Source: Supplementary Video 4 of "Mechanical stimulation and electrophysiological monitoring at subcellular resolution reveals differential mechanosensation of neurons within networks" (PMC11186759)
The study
The authors combine atomic force microscopy (AFM), high-density microelectrode arrays and fluorescence microscopy to press on single rat cortical neurons in culture, measure their stiffness and record their activity.

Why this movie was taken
It is the low-pressure example of static compression, filmed by time-lapse confocal microscopy with the AFM mounted on the microscope. Primary cortical neurons from E18 Wistar rat embryos are grown on glass. In the static protocol, a 5 µm silica bead glued to a cantilever is lowered onto the soma, here to 0.1 kPa, held for 60 s and then retracted. The caption says the neurons express the calcium sensor GCaMP6s (presumably the green; brighter when calcium rises). Blue is not explained in the available text; grey appears to be transmitted light. Single panel. The printed clock runs from 0.00 to 1437.85 s, much longer than the 60 s hold; when the press starts and ends is not stated. Scale bar 10 µm.

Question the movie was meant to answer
How do the shape and appearance of the neuron compare before, during and after the compression?

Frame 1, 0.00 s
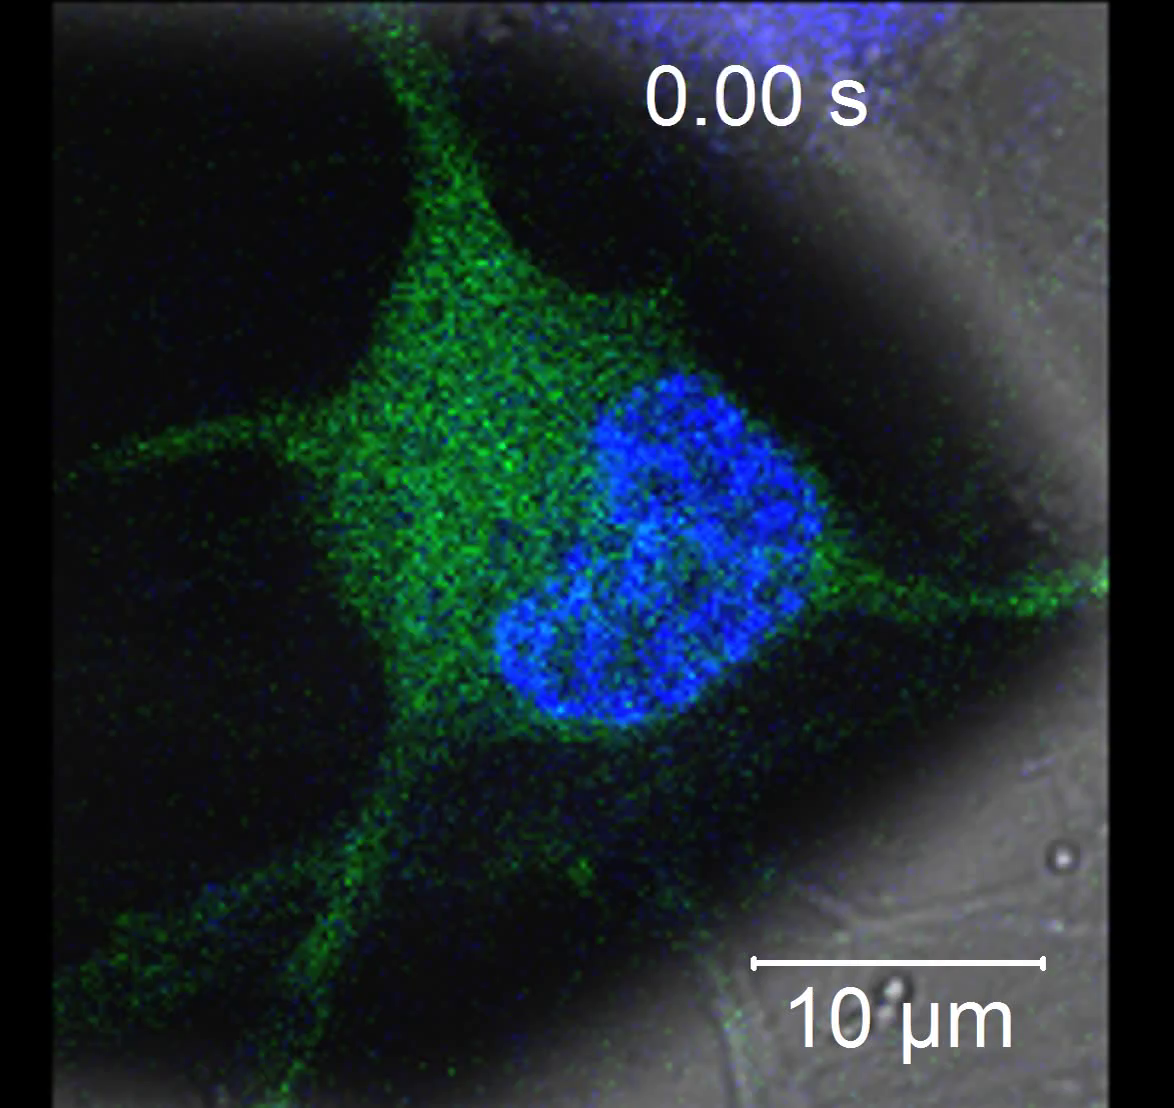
A cultured cortical neuron sits at rest, or close to it, beneath the AFM cantilever, whose shadow blocks the transmitted light around the cell. Its soma is about 18 µm across and tapers into several neurites, so the cell is multipolar and still anchored to the glass through them. GCaMP6s fills the cytoplasm and neurites evenly and dimly, with no bright patch or wave, which fits low resting calcium, although one frame cannot separate calcium from sensor level. The unexplained second label marks the nucleus, probably through a DNA dye. The nucleus lies against one side of the soma and is indented toward the main cytoplasmic mass, perhaps where organelles such as the Golgi crowd against it.

Neurons normally keep cytosolic calcium near 100 nM with pumps and exchangers, and let it rise through voltage-gated, synaptic or mechanosensitive channels. The membrane, actin-spectrin cortex, cytoskeleton and comparatively stiff nucleus share any load on the soma. A 0.1 kPa press tests whether these structures deform and recover, and whether calcium entry follows. The smooth outline, intact neurites and compact nucleus show no injury. Contact by the bead cannot be judged here, so this is only a provisional baseline, and the nuclear notch cannot be blamed on pressing.

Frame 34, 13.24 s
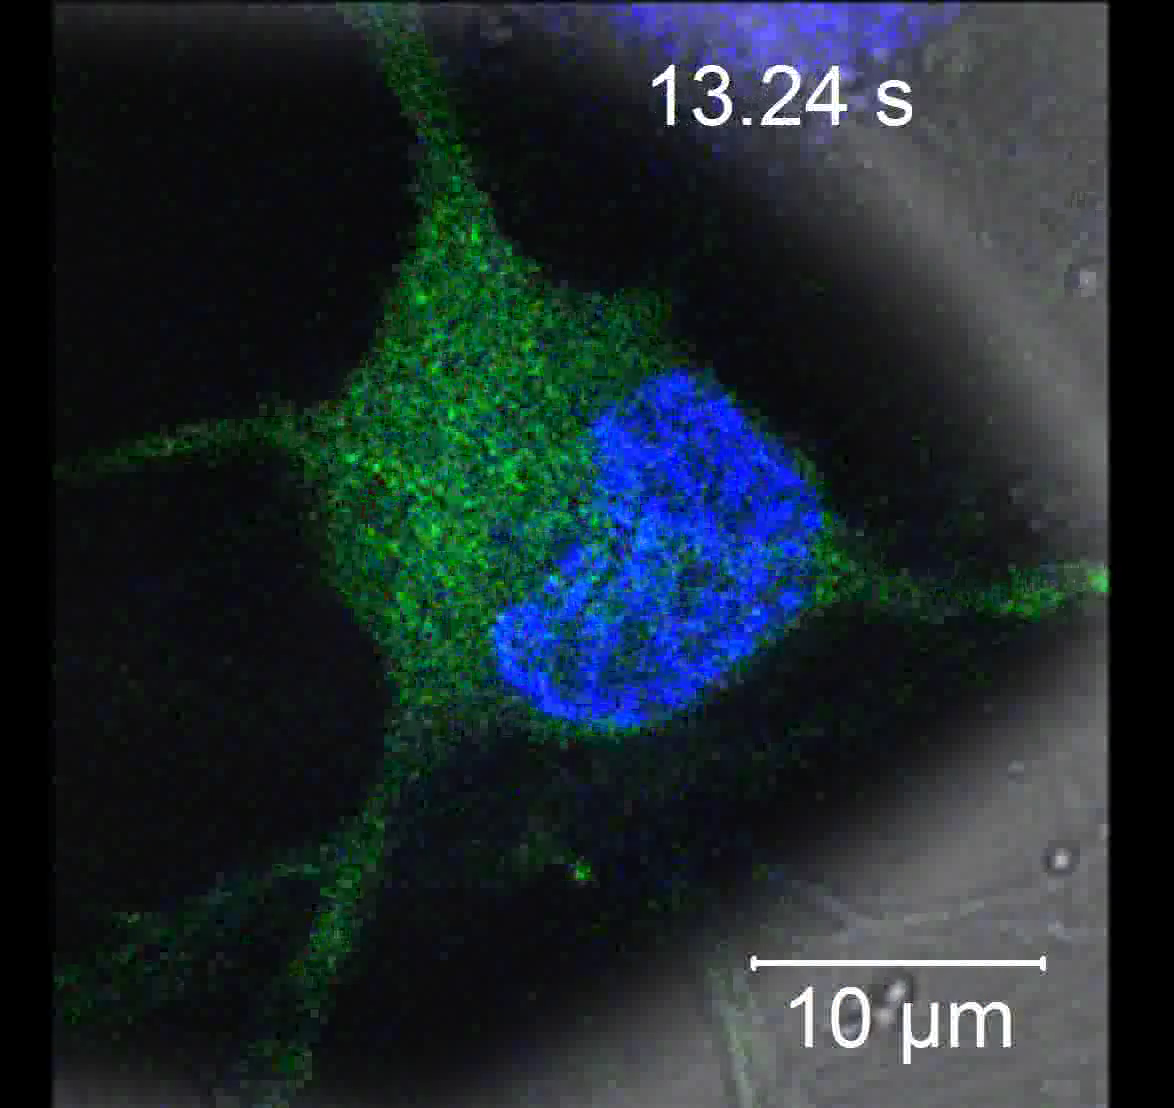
The neuron holds its resting state over these 13 s, with no sign of a calcium response or mechanical yielding. GCaMP6s stays dim and spread through the soma and neurites, with no sustained rise or spreading wave. A burst of firing or a large calcium entry should brighten this slow sensor for a second or more, so the cell is probably quiet, with pumps and exchangers balancing any leak. A single spike could still fall below the noise or between the moments sampled.

The soma outline, neurite attachments and nucleus keep their positions. If the bead were flattening the cell appreciably, the soma or nucleus would probably spread sideways in this plane, and neither does. Either loading has not begun, or 0.1 kPa is too gentle to deform them visibly. The nuclear notch also persists, which suggests a standing feature of nuclear shape rather than a passing distortion, and strengthens this as a working baseline.

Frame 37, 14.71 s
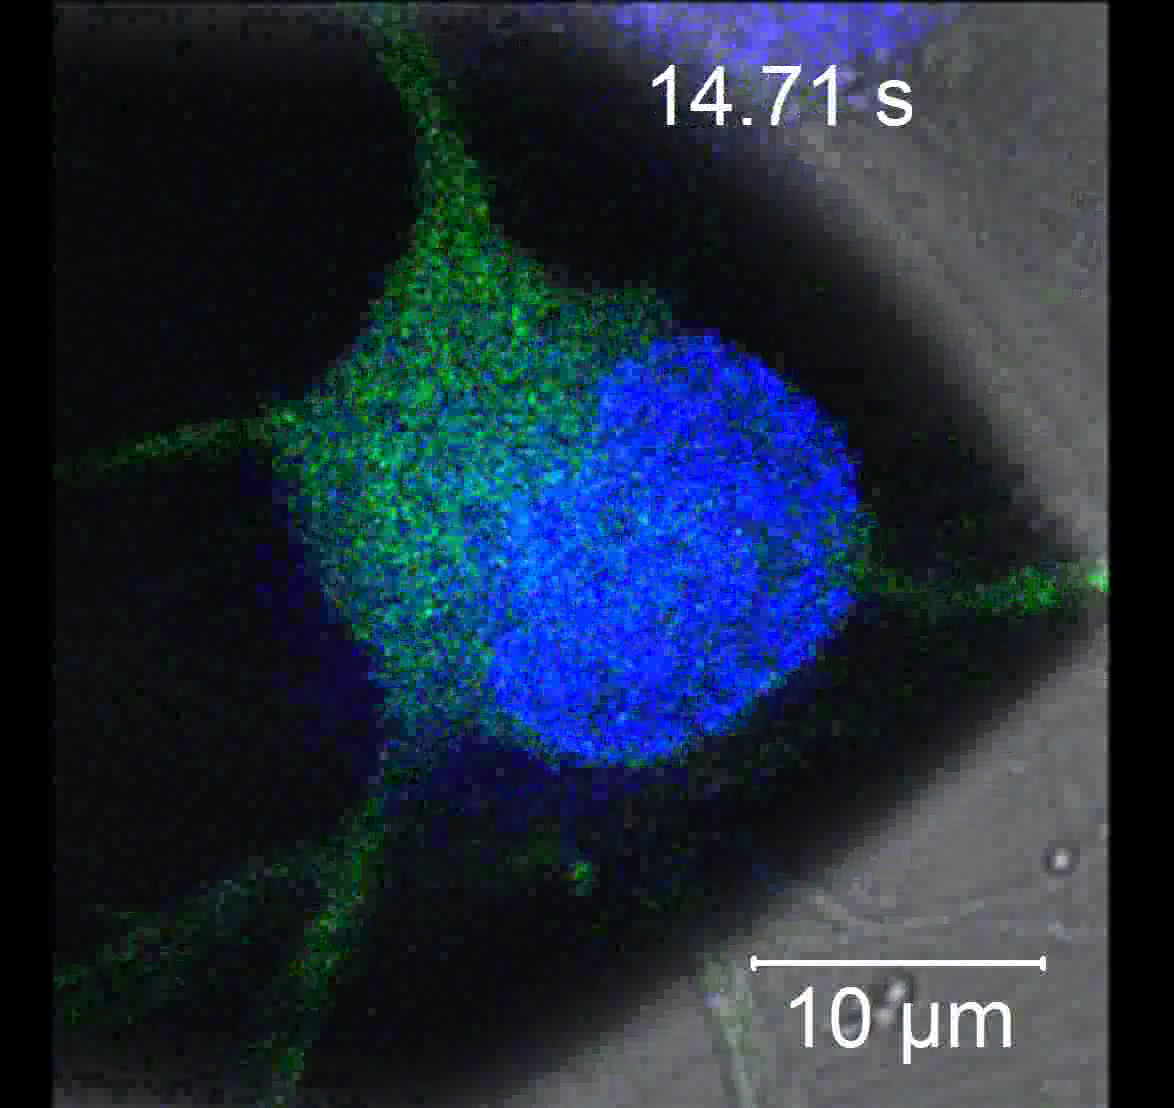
The neuron now deforms abruptly, probably because the cantilever has come down and the bead has begun to load the soma: the shadow edge sharpens in the same step, as expected when the lever nears the imaged plane. Within one sampling step of about 0.7 s, the nuclear profile grows from roughly 11 × 12 to at least 13 × 15 µm and its notch largely fills in. The soma bulges by 1 to 2 µm on the nuclear side, while the neurites stay attached. A dark body in the cytoplasm that excludes GCaMP6s, probably a vacuole or other organelle, jumps about 1.3 µm away from the nucleus. Growth or osmotic swelling is unlikely to be this fast, so the response looks passive: nucleus and cytoplasm are squeezed sideways.

A focal shift could cut a wider level of the nucleus, but would not readily push an organelle sideways, so part of the deformation is probably real. Optics change too, since nuclear-label haze over the cytoplasm rises several-fold.

GCaMP6s brightens by about a fifth in the central cytoplasm at this same step, but not in the neurites. Because the haze appears there simultaneously, altered optics or a thicker slice of cytoplasm explains this at least as well as calcium entry, which cannot be excluded.

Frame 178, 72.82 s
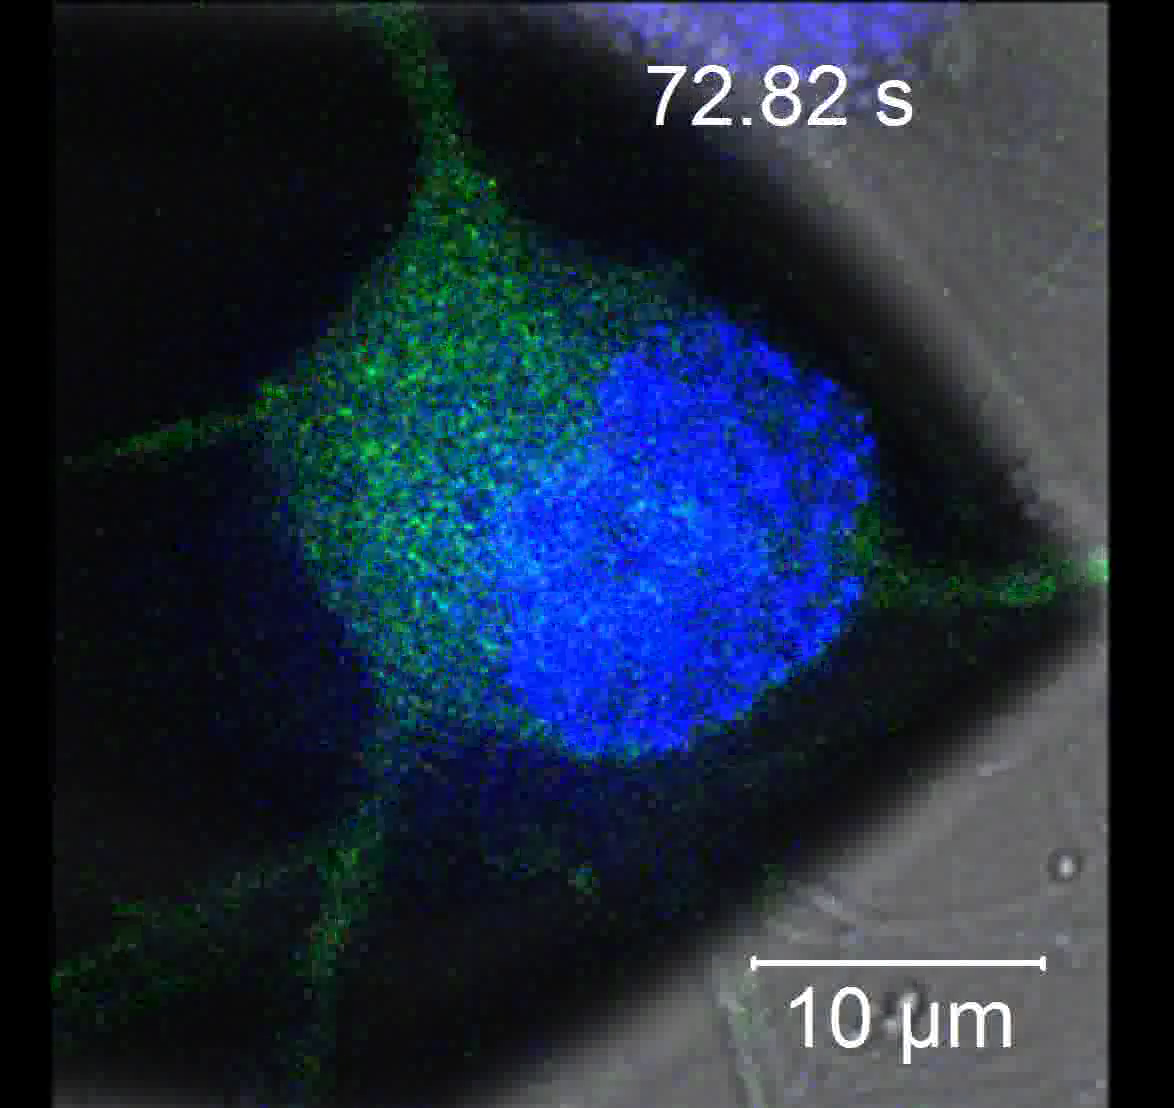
The neuron keeps its spread shape for 58 s, as expected if the bead is still loading the soma. The nucleus stays near its enlarged width, and its outline extends only about 0.5 µm toward the nuclear side of the soma, mostly by 25 s. The displaced dark bodies in the cytoplasm also stay where the press put them. So the fast step gives way to a plateau with little visible creep, probably because the cortex, cytoskeleton and nucleus soon balance the small load. This fits magnetic-bead tests in which the cortical neuron soma behaves as a soft, solid-like body, largely through its nucleus (PMC4377573).

GCaMP6s in the central cytoplasm climbs to about a third above its earlier level within a few seconds, then declines smoothly by about 10%, with no spike or spreading wave. The decline is close to this cell's usual bleaching. The nuclear-label haze rises and holds alongside it while the neurites do not brighten, so changed optics under the lowered lever probably explain the raised level, although a modest sustained calcium rise cannot be excluded. The neurites remain attached and the soma does not bleb, so the membrane appears intact.

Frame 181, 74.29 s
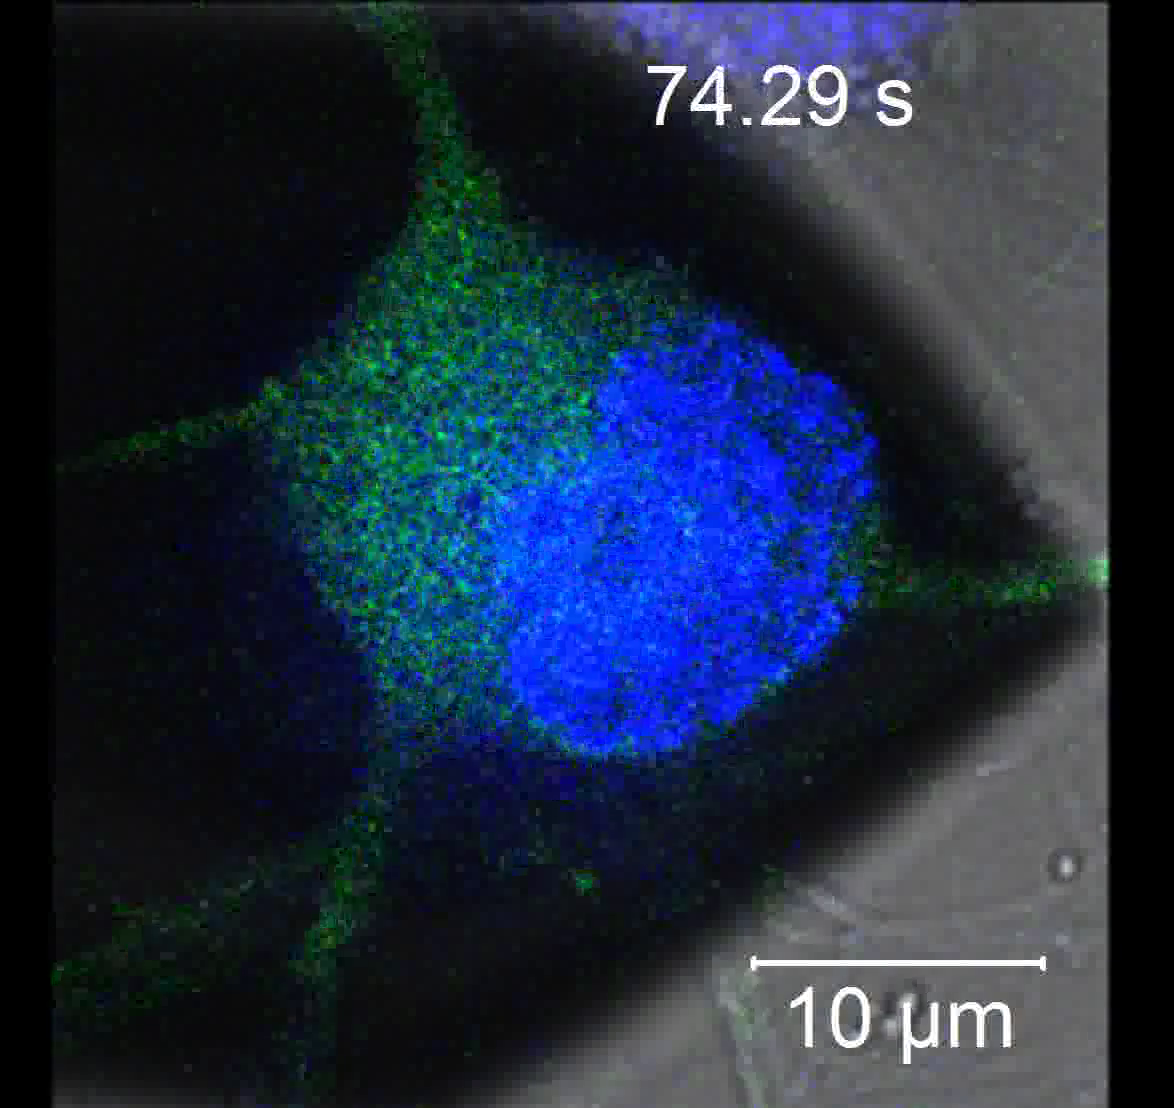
The neuron still holds its spread shape, with no visible recovery over these 1.5 s, so the soma is probably still under load. The nucleus keeps its enlarged width of at least 13 µm, and the partly filled notch has not returned to its earlier depth. The nuclear border facing the cytoplasm looks slightly crisper, but this is no larger than the flicker between neighbouring frames and could be a tiny focus change, so it is not evidence of elastic recoil. The cantilever shadow is also unchanged, which gives no sign that the bead has lifted.

GCaMP6s in the central cytoplasm remains about a fifth above its level before the press, without a further rise, and the nuclear-label haze remains too, so this raised level still cannot be read as calcium alone. If loading began near 14 to 14.7 s, a 60 s hold would be ending about now. This moment therefore serves as the late-hold reference: a nucleus and cortex that stored the load elastically should narrow quickly on release, whereas viscous rearrangement would leave a slower or incomplete recovery.

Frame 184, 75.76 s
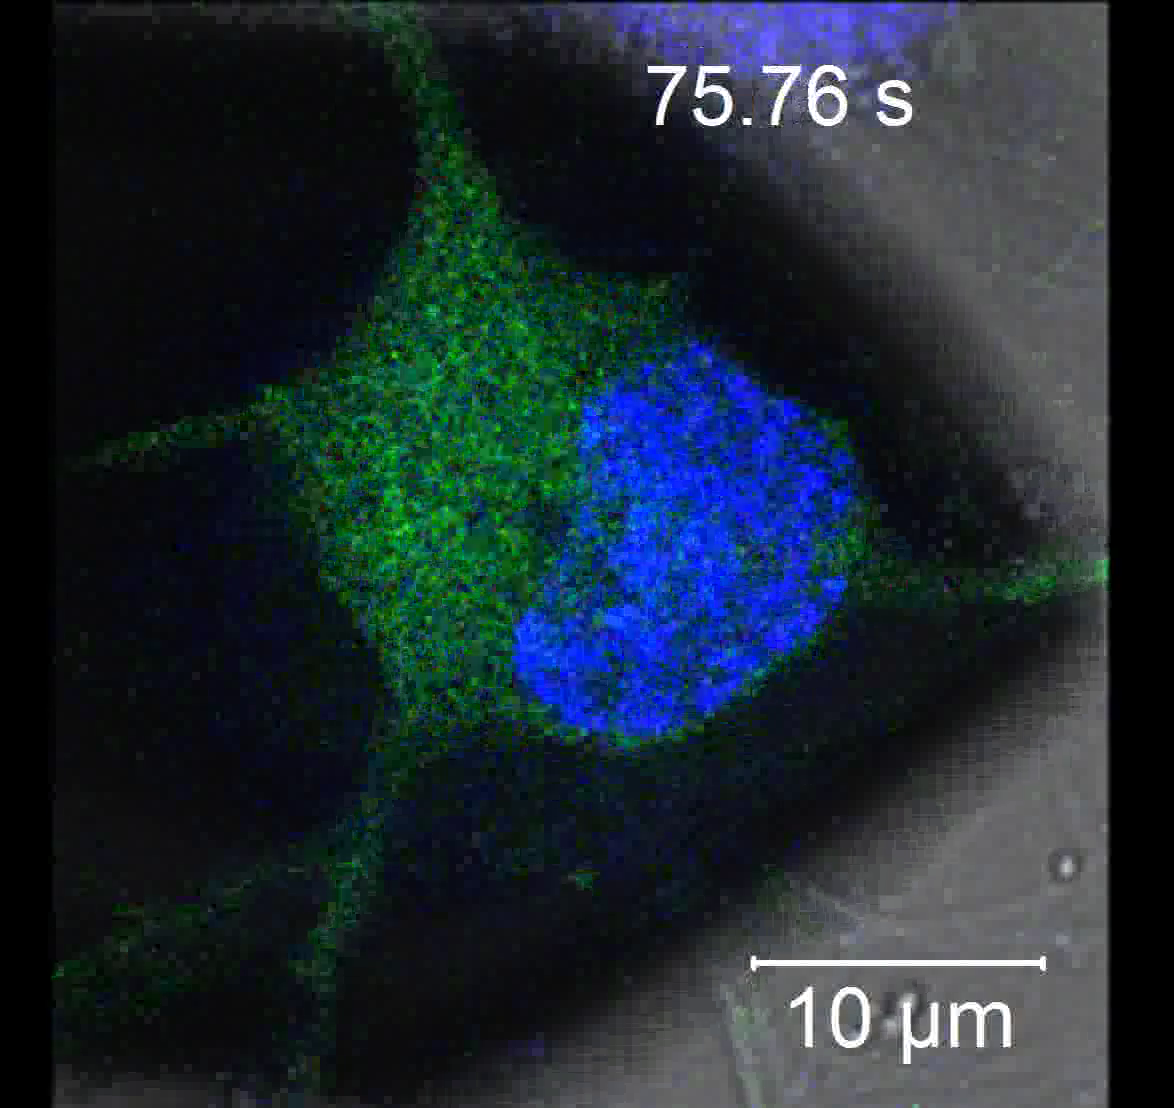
The neuron now springs back, probably because the bead has lifted off the soma. Recoil is already visible at 75.03 s: within about 0.7 s the nuclear profile shrinks to roughly 11.5 × 13.3 µm and its notch partly reopens toward the main cytoplasm, then changes little over the next 0.7 s. This comes 60 to 61 s after the fast spread, matching a 60 s hold, and the cantilever shadow blurs back in the same scans. About three quarters of the added nuclear area disappears at once, so the nucleus and cortex probably stored much of the load elastically.

Recovery is not complete. The nucleus remains longer and wider than at baseline, its notch is only a little over half as deep, and the displaced dark bodies in the cytoplasm move back by no more than a few tenths of a micrometre. The cytoplasm therefore seems to rebound less than the nucleus, although a focus shift on release could mimic part of the nuclear change.

GCaMP6s in the central cytoplasm drops by roughly a tenth in this same step, and the nuclear-label haze over the soma clears with it. That fits restored optics and gives no sign of calcium entry on unloading. The neurites stay attached and no blebs form, so unloading causes no visible damage.

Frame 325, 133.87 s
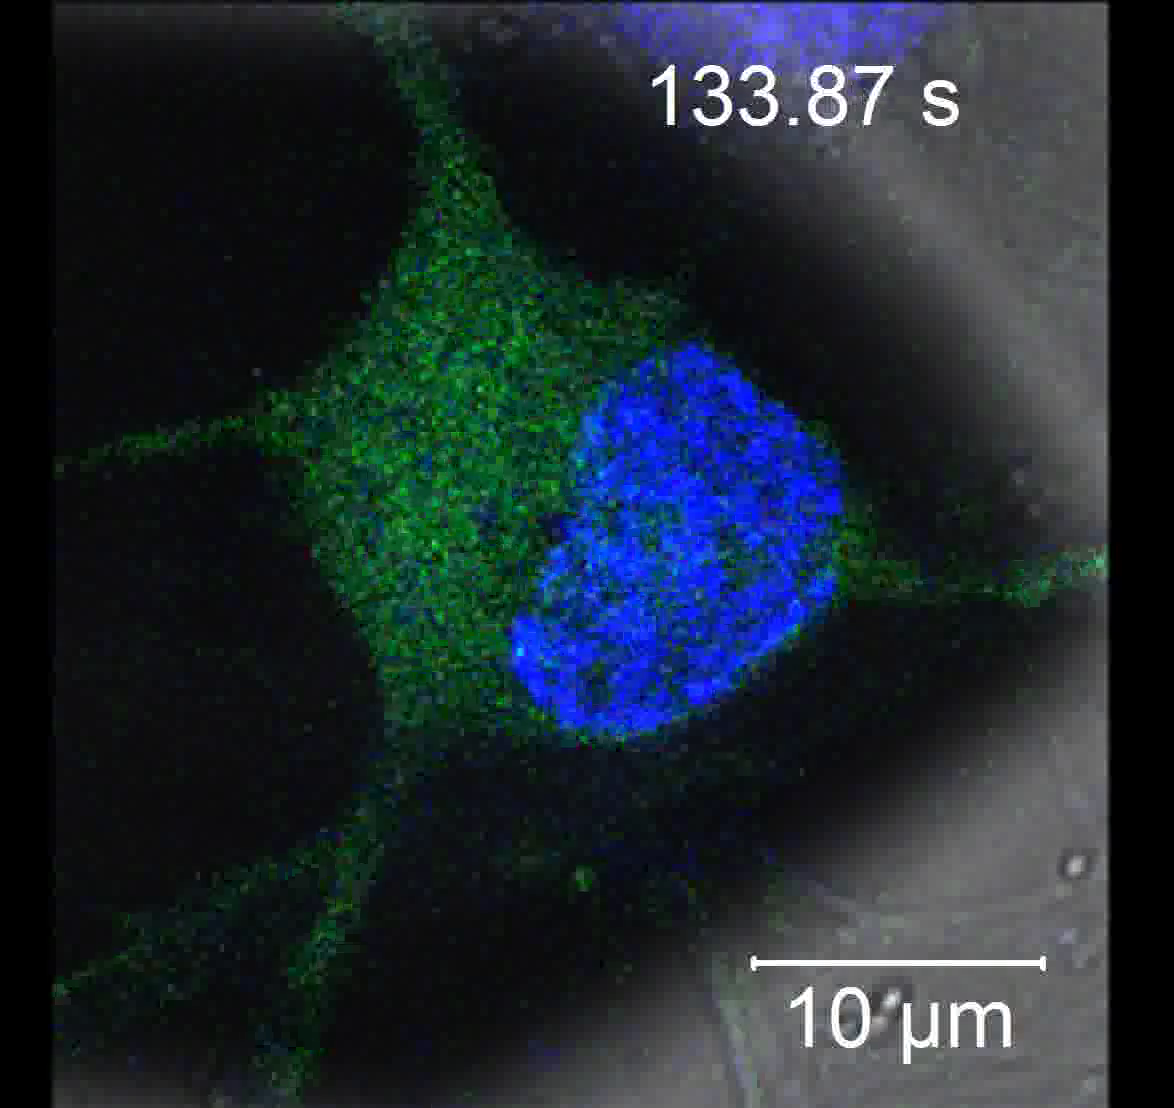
The neuron now relaxes slowly, as expected once the load is off. The outer border of the nucleus draws in by another 0.3 µm or so, about half of it by 86 s and the rest gradually over the following half minute or more. Such a tail after the fast recoil is what a viscous component of nucleus and cytoplasm would give; isolated tests on other cells also find an elastic nuclear response followed by slower viscoelastic deformation (PMC7175345).

The notch does not deepen meanwhile. Its mouth fills: the nuclear label there climbs from about half to about nine tenths of the nuclear average, leaving a dent only about 1 µm deep where it was about 2 µm before the press. Either the nuclear edge is settling into a new shape there, or the optical section is drifting slightly. The dark bodies in the cytoplasm creep back only slightly and remain displaced by about a micrometre. The cantilever shadow matches its form before the press from about 79 s, so the bead appears to be fully lifted and continued loading is an unlikely reason for the remainder.

GCaMP6s shows no surge or wave, only slow dimming that fits bleaching, which argues against a sustained, delayed calcium influx. The soma does not bleb and its neurites remain attached, so no injury is visible a minute after release.

